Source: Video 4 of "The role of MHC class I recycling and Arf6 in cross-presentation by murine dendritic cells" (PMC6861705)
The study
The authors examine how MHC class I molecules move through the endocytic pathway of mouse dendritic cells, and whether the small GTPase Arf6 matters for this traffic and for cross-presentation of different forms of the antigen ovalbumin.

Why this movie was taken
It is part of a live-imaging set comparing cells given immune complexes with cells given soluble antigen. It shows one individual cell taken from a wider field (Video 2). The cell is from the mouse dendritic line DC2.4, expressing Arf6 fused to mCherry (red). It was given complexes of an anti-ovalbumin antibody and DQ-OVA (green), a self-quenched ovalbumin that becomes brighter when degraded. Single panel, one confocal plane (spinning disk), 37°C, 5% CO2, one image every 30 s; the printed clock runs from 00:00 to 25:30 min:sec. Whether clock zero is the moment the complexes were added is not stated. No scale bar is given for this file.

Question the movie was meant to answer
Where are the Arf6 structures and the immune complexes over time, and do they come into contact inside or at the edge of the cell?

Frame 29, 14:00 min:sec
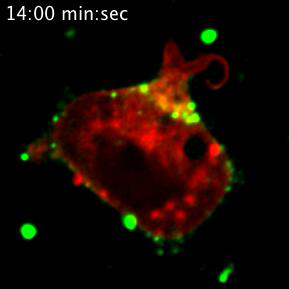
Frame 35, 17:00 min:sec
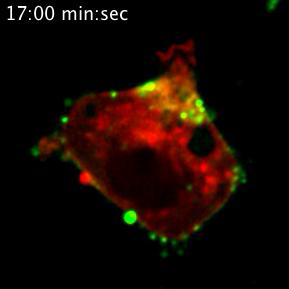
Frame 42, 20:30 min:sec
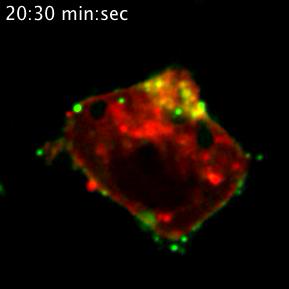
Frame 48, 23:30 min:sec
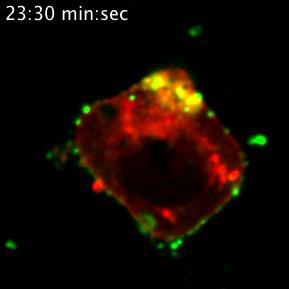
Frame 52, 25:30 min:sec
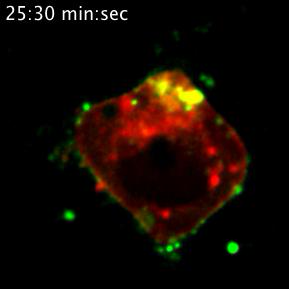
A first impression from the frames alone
Complex clusters at the lobe change from Arf6-poor to Arf6-rich over about 10 min, while a neighbouring separated punctum stays Arf6-poor much longer. Seen: at 13:00-16:30 the marginal neck clusters show mostly antigen signal. From about 18:00, and strongly from 21:30 to 25:30, they carry both signals and merge into one bright patch. The round punctum a short distance inward fluctuates, but is mostly Arf6-poor at 18:30-21:00 and never becomes as double-positive. Complexes elsewhere on the margin also stay Arf6-poor. Free aggregates show no Arf6-channel signal and bright Arf6 puncta show no antigen signal, so simple bleed-through is unlikely. Inference: clusters may gain Arf6 membrane late and selectively, as in a maturing surface pocket, rather than at first binding. The notes attribute the overlap mainly to folding, which does not easily explain why the adjacent punctum differs. One further alternative: crowded BODIPY fragments from DQ-OVA can emit at longer wavelengths, which could mimic Arf6 inside the clusters.

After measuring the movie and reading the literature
One antigen cluster clearly gains Arf6-channel signal
In one corner of one dendritic cell the overlap of antibody-bound antigen with Arf6 signal grows late in the movie, but only 1 of 7 spots followed there clearly switches from Arf6-poor to Arf6-rich, the overlap itself is the source paper's own finding, and its cause (folded membrane, delivered Arf6 or dye emission) is untested.

Dendritic cells gather antibody-bound antigen at their edge, and this paper asks whether Arf6 membranes meet it. The first reader saw clusters in one lobe turn from mostly antigen to antigen plus Arf6, with a neighbouring spot lagging, and proposed late, selective gain of Arf6 by each cluster.

The test that this claim needs most came out against it. When every antigen spot was linked through frames 27-52, only 1 of 7 lobe tracks clearly switched from no red excess to a strong one; six were flat or falling, and none of five tracks elsewhere on the cell ended with a marked excess. The other needed tests, a plain membrane marker and complexes in cells without mCherry, do not exist in the published movies.

What is seen is a growing double-positive patch in one cell. In the parent field, where red is not clipped, red in the right-hand clusters rises from 97-99 to 152 while green-poor margin is constant, and red excess per green, pooled over the cell, goes from 0.34 to 0.71. The one switching spot had almost no excess at about 15 min and +85 at 22:30 at similar green, which rules out constant bleed-through. The single lagging punctum stayed within about 30 grey levels of its surroundings.

Nor is it a first acquisition. The right clusters were already red-rich at 09:30-12:00, and the left cluster was double-positive at 13:00. A dip between two rises appears in the right clusters and in fine-scale correlation, but not in the pooled index, so I do not insist on it.

The likeliest cause is crowding of Arf6 membrane and antigen together as the protrusion collapses and bright Arf6 shifts toward the lobe. That is inference; simple folding remains possible. Dye emission is also possible: in Video 1 free aggregates redden in the green pattern, although mCherry released by swelling cells could explain this. Free complexes in Video 2 stay red-free. A dim cell shows little red on bright clusters for most of the recording, but reaches 0.29-0.45 at two later points, which weakens that control.

Among four other cells followed, one has comparable though fluctuating overlap, one a late partial rise, one none, and one is saturated.

The paper already reports Arf6 moving to meet complexes and prints this cell in Fig 9I; Fig S6 offers no red-channel control. Little is left as new: one spot, one neighbour, one cell.

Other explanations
1) Pure geometry (thicker folded lobe brightens any marker): about 25%. For: rise accompanies folding and compaction; 6 of 7 spots gain no red over their surroundings, as a regional effect predicts. Against: green-poor pixels beside the right clusters rise less (62 at f27, about 80 at f50-52, vs 99 to 152) and fine-scale correlation rises. Not excluded.
2) Antigen-derived red (BODIPY dimers or photoconversion): about 20%. For: in Video 1 free aggregates redden, red/green 0.14 (f8), 0.40 (f30), 0.91 (f60); one region goes from red 9 to 58 as green falls 63 to 43 and correlation rises 0.25 to 0.96 at f60; resident aggregates redder than recent ones at f30-60, but only 1-5 residents per frame and reversed at f80. Dimer excitation at 561 nm is shown, and photoconversion cited, in PMC6667493. Late dim-cell rise also fits. FigS6C shows bound complexes are already bright on ice, so green brightness alone does not show degradation. Against: Video 1 cells swell and bleb, so released mCherry may coat aggregates; free complexes in Video 2 stay red-free.
3) Constant bleed-through: rejected, similar green gives about 0 or +85.
4) Gain or bleaching: rejected, margin red flat.
5) Focus change in one plane: about 5%, untestable.

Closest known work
Nearest: PMC6861705, the source (opened): same cell and same late overlap; what is left as new is only that the overlap exists earlier, and that 1 of 7 spots switches while a neighbour does not. PMC4502309 (passages opened): ARF6 on zymosan cups in RAW264 macrophages, then lost from internalised phagosomes; same protein at uptake sites, different particle, cell and time course. PMC6667493 (passages opened): BODIPY red-shifted dimers at 561 nm and cited photoconversion; relevant to the dye rival, not DQ-OVA. PMC4919869, PMC3726685 (openings only): plasma-membrane-connected virus compartments, a loose parallel to a surface pocket. Searches 26, 28, 35, 39 gave no report of Arf6 gain on single immune-complex clusters, within the open collection only.

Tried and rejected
Per-spot switching as a general rule: failed, 1 of 7 lobe tracks. My own two-wave reading: supported by right-cluster red and fine-scale correlation but not by the pooled index (0.34, 0.35, 0.40); no longer claimed as established. Constant bleed-through and gain change: rejected. Clipped Video 4 values: replaced by Video 2. Photoconversion controls that failed technically: resident lower-margin blob (red 22-36 against 19-25 around it over f2-20, no rise, then lost) and a stuck dot in Video 3 (excess 6-27, no trend, lost by f25). Video 7: red saturated 49-66%. Upper-left bright cell in Video 3: red saturated 79-94%, so its earlier apparent 0.59 is withdrawn. 'Cell' at (117-121, 22-25) in a check is the clock text.

